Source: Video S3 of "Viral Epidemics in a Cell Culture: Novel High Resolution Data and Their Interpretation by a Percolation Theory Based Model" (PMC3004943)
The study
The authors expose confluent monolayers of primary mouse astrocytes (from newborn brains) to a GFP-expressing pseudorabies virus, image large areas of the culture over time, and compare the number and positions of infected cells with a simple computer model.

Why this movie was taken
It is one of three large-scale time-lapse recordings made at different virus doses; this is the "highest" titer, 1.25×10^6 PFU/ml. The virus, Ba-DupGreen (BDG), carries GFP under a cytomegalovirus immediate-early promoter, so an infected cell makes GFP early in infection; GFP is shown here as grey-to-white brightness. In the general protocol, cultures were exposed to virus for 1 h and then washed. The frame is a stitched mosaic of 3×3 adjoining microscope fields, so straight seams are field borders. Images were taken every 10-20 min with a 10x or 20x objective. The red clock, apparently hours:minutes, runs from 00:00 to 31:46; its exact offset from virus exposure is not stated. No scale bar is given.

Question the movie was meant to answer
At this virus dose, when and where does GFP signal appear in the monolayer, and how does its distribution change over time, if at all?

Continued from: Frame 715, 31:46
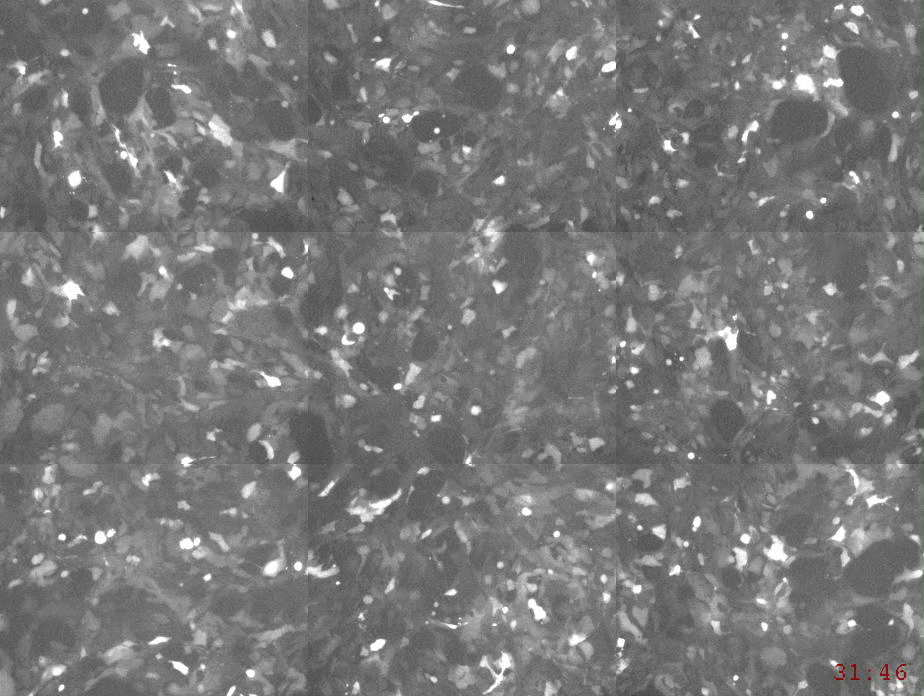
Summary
A high dose of GFP-expressing pseudorabies virus drives astrocytes throughout the monolayer from early viral gene expression into asynchronous cytopathic damage. In other work, the viral genome enters the nucleus and the CMV promoter is read before progeny form, so GFP reports early expression. Almost no cells glow at 00:00. Scattered cells appear by 01:43, and separate dim cells lie in all nine fields by 03:49. They brighten through 10:10 while neighbours join them, and broad, flat cells fill most spaces by 16:34. Differences in genomes received, entry time and cell state probably set the early staggering; second-round infection probably adds many of the later, dimmer cells.

Damage follows unevenly. The first bright cells round up and vanish by 08:24-09:28, well before the sheet opens. Smooth-edged dark areas are visible from about 13:22, definite openings appear by 15:51, and gaps become prominent by 23:23, probably through contraction, weakening adhesion and cell loss. The steep GFP rise ends at about 13:00-13:30, with only slow gain to about 18:00-20:00 and little change afterwards. Individual cells keep collapsing until 31:24, most often between 23:23 and 27:22, yet most of the GFP-positive sheet remains attached.

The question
GFP appears within the first two hours of the clock in scattered cells, occupies all nine fields by 03:49, and then becomes denser and brighter nearly everywhere, with no front moving out from founders. The 00:00, 06:17 and 16:34 frames show this filling-in; 23:23 and 31:46 show a plateau interrupted by dark gaps. The movie answers when and where signal appears, within detection limits and relative to its own clock, because the offset from exposure is unknown. It answers the cause partly. Until 06:17, new signal arises regardless of distance from earlier expressers, as direct first-round infection predicts. From about 08:03 to 12:39 it is two to three times commoner beside early expressers than far from them, and then the remote spaces fill. In the same study's lower-dose movies, dim flat cells spread around bright founders, and around one tracked founder they appear about five hours after it lights up. Second-round spread is therefore the likelier source of many later cells, though slow first-round expressers, clustered susceptibility and glare are not excluded. Without outlines of dark cells, the infected fraction is unknown.

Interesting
First, smooth-rimmed gaps open and widen while stretched cells border them, and none of the large gaps followed closes. Twice a cell bridging a gap contracts and disappears, at 25:11 and 29:11, and a larger hole follows. Infected astrocytes may act as tethers in a weakly anchored sheet. I am confident of the sequence, moderately of tension, because PRV dismantles stress fibres in epithelial cells (PMC4256261). Myosin inhibition, laser cuts and a mock-infected control would test this.

Second, rounding and loss are separable: some cells vanish within minutes to an hour or two of rounding and at least one without rounding, whereas one round cell in the central field persists from 23:23 to the end, more than eight hours. Separate steps may control adhesion and membrane rupture or detachment. The variable delay is clear, its cause is not. Membrane-impermeant dye, caspase reporters and phase imaging could distinguish lysis, apoptosis and detachment.

Third, GFP onset and brightness vary widely between nearby cells, and the late, flat cells never become as bright as the compact early ones. Genome number, cell-cycle state, antiviral defence or infection in a later round could explain this; I am confident of the variation but not the cause, since cell thickness also alters brightness. Mixed-colour viruses, a nuclear marker, blocking viral DNA replication and interferon-pathway blockade would help.

